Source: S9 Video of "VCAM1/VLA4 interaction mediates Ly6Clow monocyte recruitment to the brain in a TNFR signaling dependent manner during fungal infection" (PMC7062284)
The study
The authors infect mice intravenously with Cryptococcus neoformans, a yeast that causes brain infection, and use intravital microscopy through a cranial window in anaesthetised mice, plus flow cytometry, to study how monocytes behave in brain blood vessels.

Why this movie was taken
It is part of the work looking directly at monocytes, yeast and the vessel wall together in a live animal. The mouse is CX3CR1gfp/+, in which monocytes express GFP (green). It was imaged 18 h after injection of 20 million yeast, which appear red; the caption does not say whether by tdTomato or a dye. Green and red overlap looks yellow. Single view of a brain postcapillary venule; the blue dashed lines are not explained but probably mark the vessel edges. The printed clocks give the time of each colour channel, running from 0 to about 17 min 48 s over 90 frames (about 12 s apart). The white scale bar is unlabelled in the movie; the matching figure uses 10 µm.

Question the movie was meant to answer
How do a monocyte and the yeast behave over time, relative to each other and to the vessel wall?

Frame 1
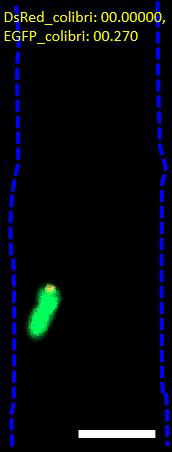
A brain postcapillary venule carries blood out of the capillary bed, and its endothelium is where leukocytes most readily slow, adhere and crawl. In mice, monocytes with high CX3CR1 are known to patrol such walls using integrins such as LFA-1, scavenging particles from the lumen; inflammatory monocytes also express CX3CR1, at lower levels, so GFP alone does not say which subset this is. Cryptococcus can reach the brain as free yeast caught in small vessels or, as other work proposes, inside phagocytes that carry it. The movie asks whether a monocyte holding yeast stays, crawls, leaves or releases it.

Here, 18 h after infection, one GFP-expressing monocyte lies within the presumed vessel edges, closer to one side. It is elongated, about 7 µm long if the bar is 10 µm, which suits a polarised, adherent cell better than a round one carried by flow, though a single frame cannot prove adhesion. Yeast signal sits at one tip and overlaps the GFP, so the two are already associated. The yeast may be ingested or bound outside; this projection cannot separate these. The signal is only 1–2 µm across, smaller than a typical whole yeast, so it may be a partly labelled cell or a fragment. No other yeast or monocyte is visible.

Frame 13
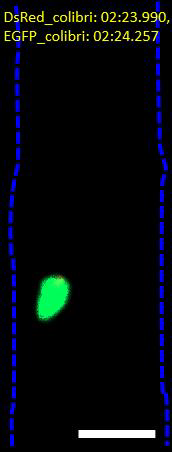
The monocyte is held against the vessel wall and is shifting slowly, with its yeast-bearing end in front. It stays in the venule for over two minutes while its centre moves only about 2 µm, roughly 1 µm/min if the bar is 10 µm. A free cell would be swept away by flow within moments, so this strengthens the case for adhesion. Patrolling monocytes in venules elsewhere crawl at about 9–17 µm/min (PMC5742122), so this one is barely travelling.

Its rear draws in about twice as far as its front advances, and the cell becomes shorter and broader. Probably actomyosin is contracting the rear as adhesions there let go, while the front spreads, though a change of focus or tilt could add to the widening.

The yeast signal stays at the leading tip but fades, returns and weakens again. That flicker fits a particle moving through focus or being covered by bright GFP better than release or digestion. Separate yeast-channel specks do appear at 0:36, in a short row about 31–35 µm ahead, and faint traces recur at one of those spots until 2:12. They lie too far ahead to be yeast released by this monocyte in 12 s of slow crawling. Probably they are yeast or fragments held there and only sometimes in focus, although part of the row could be a particle passing in the blood.

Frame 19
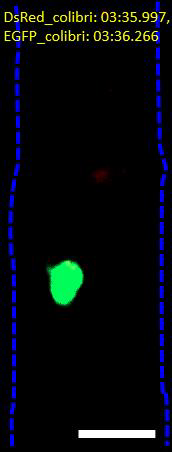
The monocyte crawls faster now, still led by its yeast-bearing end: its centre moves about 2.5 µm in 72 s, roughly 2 µm/min if the bar is 10 µm. Both front and rear advance, so the cell body is now being carried forward rather than mainly shortening. It moves obliquely, along the venule and away from the nearer presumed edge, probably over endothelium above or below the focal plane. A small projection appears on its flank near the front, perhaps an exploratory protrusion.

The yeast signal stands out at the tip when the GFP outline shrinks and blurs, and merges with it when the outline expands. This supports focal shifts as the cause of the flicker and places the yeast at the cell's periphery, either bound or inside.

A faint, separate signal in the yeast channel now appears about 12 µm ahead of the monocyte. It may be another yeast drifting by or arriving. Release is unlikely to explain it, because the monocyte keeps its tip signal and no transfer is seen.

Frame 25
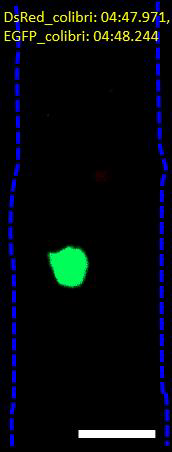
The monocyte keeps crawling the same way, then slows. Its front advances about 1.3 µm in the first 24 s but only about 0.5 µm over the next 48 s, if the bar is 10 µm. The rear continues to draw up, so the cell ends shorter and broader; probably rear contraction is outlasting protrusion at the front. The flank projection blunts and reappears, which may be renewed wall probing or just focus.

The yeast stays with the monocyte: its signal brightens at the leading end, then is lost again in the broad, bright outline. Because this repeats a pattern already seen, the latest loss is not evidence of release or killing.

The separate faint yeast signal vanished and is back at nearly the same place, which corrects my suggestion of a drifting yeast. It is more likely a yeast held in place, perhaps on the wall or outside the vessel, and only sometimes in focus. The monocyte's front is now about 10 µm from it, but one approach does not show attraction.

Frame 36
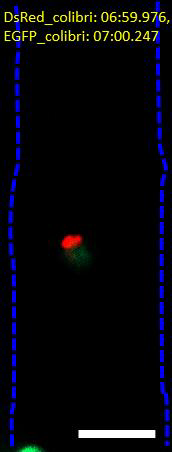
For nearly two minutes the monocyte barely crawls, with its centre advancing about 1.5 µm (under 1 µm/min), and its flank projection rounds off. The yeast reappears at the leading end, so its earlier loss was not release, and by 6:36 its signal reaches just past the GFP edge.

Then, between 6:48 and 7:00, the monocyte loses almost all its GFP signal while the yeast brightens. A dim GFP patch remains where the cell body was and the yeast shifts less than 1 µm, so the yeast has not been carried off. A focal shift favouring the yeast would explain this best, as in the milder flickers before. Lysis with GFP leakage, or detachment that leaves the yeast behind, is also possible; later frames must decide.

Unmasked, the yeast signal is two-lobed and about 2.5 µm wide: perhaps two particles or a budding cell, and larger than I first judged. Another GFP-expressing cell appears about 25 µm behind, near one presumed wall. It is probably a second monocyte, though the original, detached, cannot be excluded.

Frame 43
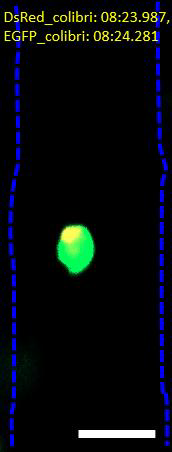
The monocyte is intact and still holding its yeast, so its near-total GFP loss was a transient focus or tissue shift, ruling out the lysis and detachment I left open. Full GFP brightness returns within 12 s at nearly the same place, too fast and complete for repair or replacement. The GFP-expressing cell seen behind was therefore a separate cell. From 8:00 to 8:24 a dim, blurred GFP patch moves up along the nearer presumed wall, to about 15 µm behind the monocyte. It is probably a GFP-expressing cell travelling the same way at another depth, perhaps the one seen at 7:00.

The monocyte barely crawls: its front gains about 0.7 µm by 7:36, then almost stops. Its flank is smooth, but from 8:12 its rear tapers into a short tail. This resembles a uropod, probably where rear adhesions release late, so the cell is still polarised.

The yeast keeps its place at the front, at times ringed by GFP. That fits ingestion without proving it. A weaker yeast-channel signal recurs deeper in the cell body, perhaps a second particle or out-of-focus yeast.

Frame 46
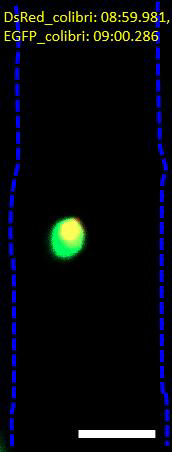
The monocyte draws in its rear tail and rounds up while still gripping the wall and its yeast. The tail lasts to 8:36 and is gone 12 s later, and by 9:00 the rear has come forward about 1.9 µm against 0.9 µm for the front. That fits a late release of rear adhesions, as I guessed, although focus could also hide a thin tail.

Between 8:36 and 8:48 the GFP cell body swings about 1 µm toward the nearer presumed edge, but the yeast barely moves, so it goes from one flank to the middle and then the other side of the front. The monocyte may be pivoting around its cargo, but tissue motion in the 0.3 s between channels is the likelier cause, because the GFP patch behind vanishes in the same step. For that reason, the slivers of yeast signal outside the GFP do not prove external binding.

The yeast signal broadens from about 2.8 to 3.4 µm, probably from better focus rather than growth. The GFP patch behind brightens and sharpens at 8:36, now about 14 µm from the monocyte and about 2 µm further along and inward from the wall than before. It is then lost by 9:00, more probably out of view at its depth than gone.

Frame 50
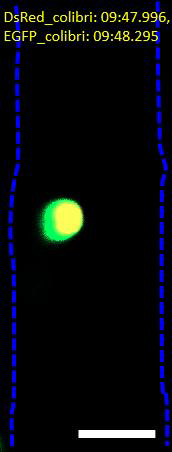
The monocyte resumes crawling and speeds up, carrying its yeast further along the venule, while a dim GFP-expressing cell gains on it from behind. Its centre moves about 2.5 µm in 48 s, roughly 3 µm/min if the bar is 10 µm, with its last steps the longest. Front and rear advance together while the cell stays compact and nearly round. Rear adhesions released during the earlier rounding may have freed it to move, though blood flow could also be pushing a loosely held cell. It now veers toward the nearer presumed edge, reversing its earlier oblique course.

The dim, blurred patch behind was not lost: it returns at 9:12 and by 9:48 lies only about 5 µm from the monocyte's rear. Since 8:24 it has advanced at about 8 µm/min, close to the patrolling speed reported in some venules (PMC5742122), so it probably marks a second cell crawling along the same wall at another depth.

The yeast signal expands from about 3.4 to 4.2 µm, far too fast for growth. A deeper, dimmer portion probably comes into focus. This size fits a whole small yeast, so my early suggestion of a fragment now looks unlikely, though two adjacent particles remain possible. The yeast reaches the flank facing the lumen by the end, which does not settle whether it is ingested.

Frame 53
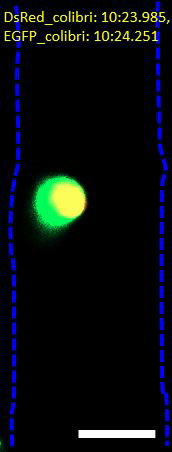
The monocyte crawls faster still, carrying its yeast, as the dim GFP-expressing cell behind catches up with its rear. Its centre moves about 2.3 µm in 36 s, nearly 4 µm/min if the bar is 10 µm. The front gains about 0.8, 0.9 and then 1.2 µm per step, while the GFP rear lags until a late jump of about 1 µm. That cycle could be protrusion followed by rear contraction, but the rear is now hard to read.

At 10:00 a faint patch is still separate, about 4 µm behind; at 10:12 it is gone, and a dim GFP trail instead spreads from the monocyte's rear on the side nearer the wall. The timing and position suggest the trail is the following cell, now overlapping the monocyte at another depth, rather than a new uropod, although the blur cannot exclude a tail. The veer toward that wall has largely stopped, and the monocyte now runs along the venule.

The GFP outline widens from about 5.5 to 6.8 µm, as an added cell, spreading or focus would all do. The yeast first shrinks inside a GFP rim, then also enlarges, so focus probably contributes. By 10:24 it again reaches the lumen-facing flank: it stays attached, but ingestion remains unproven.

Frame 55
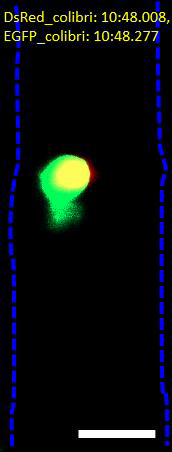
The yeast-bearing monocyte makes its fastest advance yet, with what is probably a second GFP-expressing cell close behind it. Its front gains about 1.6 and then 1.3 µm, near 7 µm/min if the bar is 10 µm, and its yeast moves as far, about 3.3 µm.

The dim trail seen earlier becomes a bright rear lobe, and the joint outline is nearly 10 µm long. At 10:36 the lobe is about 5 µm wide behind a waist, as broad as a small cell; by 10:48 it is narrower and its end is frayed in two. It could be a stretched uropod peeling off the wall. However, its farthest edge keeps coming forward by about 1 µm per step, in line with the patch that approached from behind, so it is not simply a held rear. A following cell that overlaps or touches the monocyte fits better, and may also be coming into focus. Whether it pushes the monocyte, or both speed up together, cannot be seen.

A faint sliver of yeast signal passes the lumen-facing GFP edge. It lies close to the spot where the separate, stationary yeast signal was seen earlier, so that yeast may contribute, as may tissue motion between channels. Ingestion remains unproven.

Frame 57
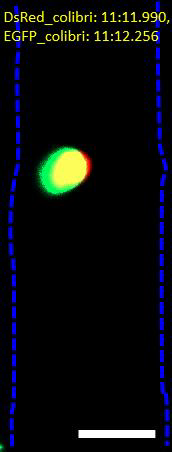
The monocyte's burst ends: it stops with its yeast, and the GFP lobe behind it disappears. The front advances about 0.8 µm and then hardly moves, while the yeast gains about 0.7 µm and halts. The lobe first shortens, its farthest edge coming forward about 1 µm as before; by 11:12 it is gone, and the outline shortens from nearly 10 to about 6 µm if the bar is 10 µm.

If the lobe was a uropod, rear adhesions released and the tail was pulled in, with no lurch of the front on release, as expected of a cell held by its own front adhesions. If it was the following cell, that cell has slipped above or below the monocyte, moved out of focus or left. The steady approach from behind favours the following cell, but no separate cell emerges ahead to confirm it. Either way, the monocyte stays put in the vessel, so it is still adherent.

The yeast remains in the front half, and its signal broadens to about 5 µm, probably from better focus. Its rim past the lumen-facing GFP edge is brighter, but this still does not settle ingestion. A thin GFP sliver about 35 µm behind, just outside the presumed vessel edge, has now been present for some minutes; whether it is intravascular is unclear.

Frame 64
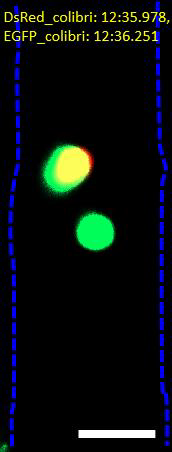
The first monocyte stays paused and anchored with its yeast, while another GFP-expressing monocyte, sharply in focus, enters from behind and moves up the venule. Over 84 s the anchored cell shifts only about 0.5 µm, if the bar is 10 µm, so its burst was followed by a true stop.

The newcomer, which I call the second monocyte, is round, about 5 µm wide, and carries no visible yeast. Between 12:12 and 12:36 it covers about 14 µm in each 12 s step, if it is one cell throughout, or about 1.2 µm/s. That suits slow rolling, typically supported by brief selectin or integrin bonds, better than free flow or crawling. If it is rolling, blood probably flows this way, and the first monocyte has been crawling downstream. It is now about 3 µm from the first cell, but nothing yet shows recruitment.

At 11:48 only, a patch of yeast signal without GFP reaches some 3–5 µm beyond the first monocyte's lumen-facing flank, about where the stationary yeast signal was seen at 3:36 and 4:48. The monocyte has probably come alongside that held yeast, which flashes into focus; the monocyte's own yeast signal is no larger afterwards, so no uptake is seen. At 12:24 GFP briefly encircles the yeast because the GFP outline shifts about 0.7 µm sideways while the yeast stays still, probably tissue motion between channels, so this says little about ingestion.

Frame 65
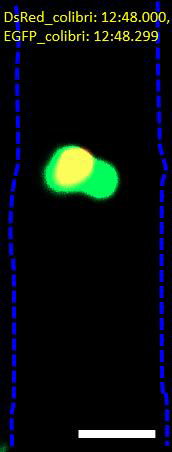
The second monocyte has reached the yeast-bearing one and now lies against its lumen-facing flank. It moved about 7 µm in these 12 s if the bar is 10 µm, half its previous step, so it slowed or stopped on the way. Bonds with the endothelium may have strengthened, or the anchored cell may have caught it; in other vessels, adherent leukocytes can capture passing ones through L-selectin and PSGL-1. It could also be rolling past at another depth, photographed as it overlaps. It is still nearly round, with no sign of spreading or crawling.

The first monocyte and its yeast shift only about 0.2 µm, so the arrival does not dislodge them. The two GFP outlines merge across a notch, but glare alone could bridge them, so membrane contact is unproven. The yeast stays in the first cell's part of the pair, with no sign of transfer. GFP now covers most of its formerly exposed rim, but the newcomer may supply that signal, so this is not new evidence for ingestion.

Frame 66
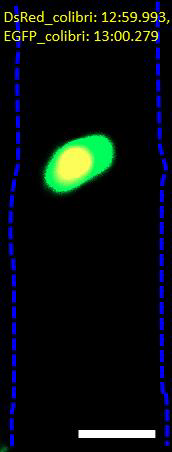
The second monocyte slides around the anchored one instead of passing it, going from its rear lumen-facing flank to its front. It moves only about 3.5 µm in these 12 s if the bar is 10 µm, after steps of about 14 and then 7 µm. This slowing, with the cells still overlapping, weakens the idea of a cell rolling past at another depth. Bonds to the first monocyte, the endothelium or both are probably holding it, while flow swings it downstream; that direction supports the flow I inferred. Active crawling is less likely at this speed, about 0.3 µm/s.

The notch between the cells has nearly gone, leaving one GFP outline about 11 µm long. That suggests closer apposition or simply more overlap, and does not show fusion.

The first monocyte and its yeast stay almost still, so the yeast has not been handed over. GFP now surrounds the yeast, but the newcomer may supply part of that rim, so ingestion remains unproven.

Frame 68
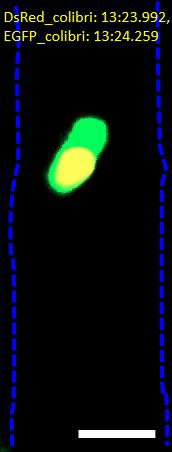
The second monocyte continues to swing around the anchored one and now sits almost directly downstream of it, still attached or overlapping. It moves about 1.5 and then 1 µm per 12 s step if the bar is 10 µm, down from 3.5 µm, so its slide is nearly spent. Flow would probably bring a cell tethered to its neighbour to rest in this position. However, at 5–7 µm/min it could also have begun crawling on the endothelium, so firm adhesion of its own is possible.

The pair turns from slanting across the venule to lying more nearly along it, and a waist reappears, showing two cells rather than fusion. They may be held by a narrow contact, or only overlap there.

The first monocyte and its yeast shift less than 0.5 µm, with no transfer. The yeast again reaches the lumen-facing GFP edge as the newcomer leaves that side, so much of the earlier rim there was probably the newcomer's. The yeast signal widens to about 5 µm, probably through focus.

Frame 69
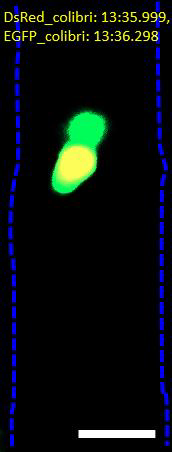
The second monocyte edges about 1 µm further downstream of the anchored one, if the bar is 10 µm, and the pair is beginning to stretch rather than swing. The newcomer rounds up to about 5 µm, and the waist now pinches in from both sides, leaving a bridge about 4 µm wide. That confirms two cells, but glare may widen the bridge, so a thinner contact or mere overlap remains possible.

The first monocyte narrows toward its rear, which stays in place while its yeast shifts forward by only about 0.3 µm. Rear adhesions are probably holding while the front is drawn downstream, either by flow pulling on a tethered neighbour or by renewed crawling. One step cannot separate these.

The yeast remains in the first cell, without transfer. A thin GFP rim now borders its lumen-facing side where the newcomer no longer lies, which modestly favours ingestion, although blur could produce it.

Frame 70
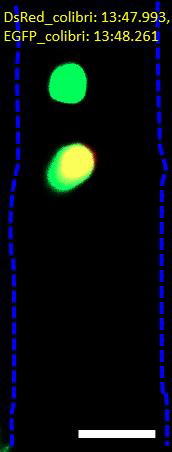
The second monocyte breaks away from the yeast-bearing one and moves on downstream, ending their contact or overlap after about a minute. It travels about 6.4 µm in 12 s if the bar is 10 µm, leaving a clear gap of about 5 µm. At roughly 0.5 µm/s it is too fast for crawling, so rolling or flow-driven displacement is likely, probably after bonds to its neighbour or the wall failed. The direction again supports the inferred flow, though it also drifts toward the nearer presumed edge. It remains compact and round, with no visible tether.

The first monocyte stays anchored and its yeast shifts only about 0.3 µm. Its narrowed rear broadens again without a marked recoil, so the earlier pinching need not have been strong traction. The newcomer leaves without detectable yeast, giving no sign of transfer, and the separation rules out fusion.

The yeast now slightly passes the lumen-facing GFP edge, so the thin rim I took as modest support for ingestion was not reliable.

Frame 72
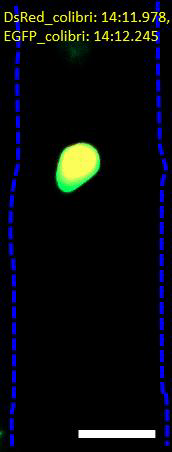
The second monocyte grips the wall briefly on its own, then moves on downstream as it fades from view, while the yeast-bearing one stays anchored. After breaking away at about 0.5 µm/s, the newcomer travels only about 1.1 µm in the next 12 s if the bar is 10 µm, and becomes angular with a narrower front. This abrupt braking without a neighbour suggests new bonds to the endothelium, perhaps integrin-based. At 14:12 a dim GFP glow lies about 3 µm further downstream, beside the clock label. That step is too short for release into free flow, so the cell has probably moved out of focus while still held back by the wall.

The first monocyte's front gains almost no ground. Its GFP rear swings about 1 µm toward the vessel's midline, turning the cell more along the venule, but the yeast moves only about 0.2 µm, so tissue motion between channels may account for much of this.

The yeast signal spreads through most of the cell, probably as focus sharpens. It passes the lumen-facing GFP edge at 14:00, yet is ringed by GFP 12 s later. The newcomer cannot supply this rim, but it appears exactly as the GFP outline shifts sideways over a nearly still yeast, as at 12:24, so it adds little to the case for ingestion.

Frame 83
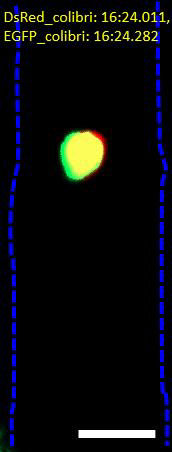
The yeast-bearing monocyte remains adhered and creeps downstream. Its front advances about 1.6 µm in 132 s if the bar is 10 µm, or 0.7 µm/min, in small, fairly even steps. The rear taper is drawn in early, and the cell is rounder until a blunt taper returns by 16:00. Adhesions front and rear are probably turning over slowly, after its faster neighbour has gone.

That neighbour's fading at 14:12 was only a brief loss of focus: at 14:24 it is as bright as before, partly under the clock label, and at 14:36 it is dimmer and crossing the edge of the field, gone by 14:48. It moves about 3 µm per 12 s, or roughly 16 µm/min, which is within the patrolling speeds reported elsewhere (PMC5742122). It probably left view still on the wall, crawling or rolling very slowly, rather than detaching.

The yeast signal now nearly fills the monocyte and partly copies its tapered outline. That may reflect several yeast, released label or GFP bleed-through, but growth is too slow. It passes the lumen-facing GFP edge almost throughout, but this sliver nearly disappears at 16:12, when the two signals are less offset sideways. A varying offset between channels probably explains much of it, leaving ingestion unproven either way.

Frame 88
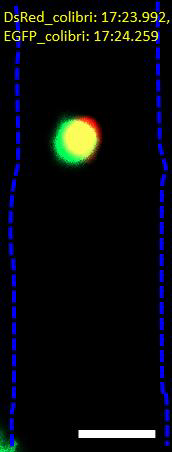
The monocyte picks up its crawl again, carrying its yeast downstream as a compact, nearly round cell. Front and rear each gain about 1.9 µm in 60 s if the bar is 10 µm, more than double the recent creep, and the cell veers slightly toward the nearer presumed edge. The rear taper is drawn in within 12 s and no tail replaces it, so adhesions are probably turning over at similar rates front and rear, without the earlier stretch and recoil.

The yeast signal contracts to a rounder, front-biased patch about 5 µm wide and no longer copies the cell outline. That weakens the idea of label spread through the monocyte or GFP bleed-through; focus probably inflated it. Its lumen-facing rim nearly disappears at 16:48 and then returns, so a fixed channel offset cannot be the whole explanation. Ingestion remains unproven.

About 40 µm behind, GFP brightens and extends to the presumed edge, perhaps an entering cell or a perivascular cell coming into focus.

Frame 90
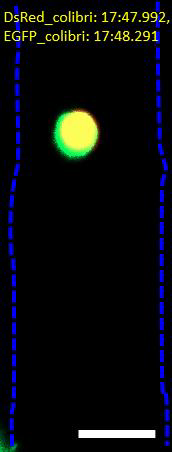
The monocyte keeps crawling downstream as a compact cell, and its yeast stays with it to the end of the recording. Front and rear each advance about 0.8 µm in 24 s if the bar is 10 µm, near the previous 2 µm/min. The front moves evenly while the rear gains most of its ground in the last 12 s, so rear adhesions probably still release slightly late, without a tail.

The yeast signal dims to a small central core at 17:36, ringed by GFP, then returns at about 5 µm with only a thin rim past the front edge. Such a quick reversal suggests focus, not digestion or release. The core's smaller size suggests the bright patches exaggerate the yeast's width. Central position favours ingestion, but yeast above or below the cell could look the same.

GFP behind stays at the presumed edge, weakening my idea of an entering cell. Over nearly 18 minutes, this monocyte crawls intermittently and retains yeast, with no visible transfer or exit from the venule.

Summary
Adherent monocytes move along venules by protruding at the front and releasing at the rear, while their adhesions resist blood flow. Here one GFP-expressing monocyte, already associated with yeast at 0:00, stays in the venule for 17:48. It moves about 23 µm (about 1.3 µm/min) if the bar is 10 µm. It moves at 2 µm/min or less until about 9:00, apart from an apparent GFP loss near 7:00 that was probably focus. From 8:00 a dim GFP patch, probably a cell at another depth, follows along the same wall at about 8 µm/min and reaches the monocyte's rear near 10:12. The monocyte then speeds up, its front reaching about 7 µm/min by 10:48, with a rear lobe that is more probably this follower than a stretched tail. By 11:12 the lobe is gone and the monocyte pauses. From 12:12 a round, sharply focused second monocyte, without visible yeast, arrives at about 1.2 µm/s, slows against the first and swings around it. It separates by 13:48, brakes, then leaves the field at about 16 µm/min by 14:48. The first monocyte crawls slowly to the end, still with its yeast.

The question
The movie answers this partly. The monocyte and yeast stay together for almost 18 minutes and move along the venule, as 0:00, 8:24, 11:12, 13:36 and 17:48 show. No release or transfer is visible, even during contact or overlap with the second monocyte (12:48–13:36). Slow, intermittent movement with long pauses, while another cell passes much faster, indicates attachment to the wall, but endothelium and adhesion molecules are not labelled. The yeast signal repeatedly passes the GFP edge (as at 11:12), and at 12:24 and 14:12 is ringed by GFP when the GFP outline shifts sideways over it; tissue motion between channels may cause either, so ingestion is plausible but unproven. A separate, stationary yeast signal (3:36, 4:48) probably flashes again at 11:48 as the monocyte lies beside it, without visible uptake. The movie does not show uptake, killing or exit into brain, nor whether the monocyte is inflammatory or patrolling.

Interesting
1. The second monocyte slows beside the yeast-bearing one, then brakes again alone. Adherent monocytes may capture others and so build clusters. The slowing is clear, but direct binding is uncertain, since that wall may simply be sticky. Many such encounters could be scored in three dimensions, with and without blocking L-selectin, PSGL-1 or integrins.

2. The monocyte's one burst coincides with the arrival of the dim GFP patch at its rear. A following cell may push it, share a less sticky stretch of wall, or merely overlap; a stretched uropod remains possible. The patch's approach is clear, its identity as a cell probable, and any influence a guess. Fast z-stacks with differently coloured monocytes could separate follower from tail.

3. The yeast signal grows from 1–2 to about 5 µm and stays mostly in the front half. This could reflect several yeast, cargo held forward or, probably, much focus and brightness change. Confidence is low. Fast z-stacks with membrane and capsule labels taken simultaneously, plus an antibody reaching only external yeast, could test position, number and ingestion.

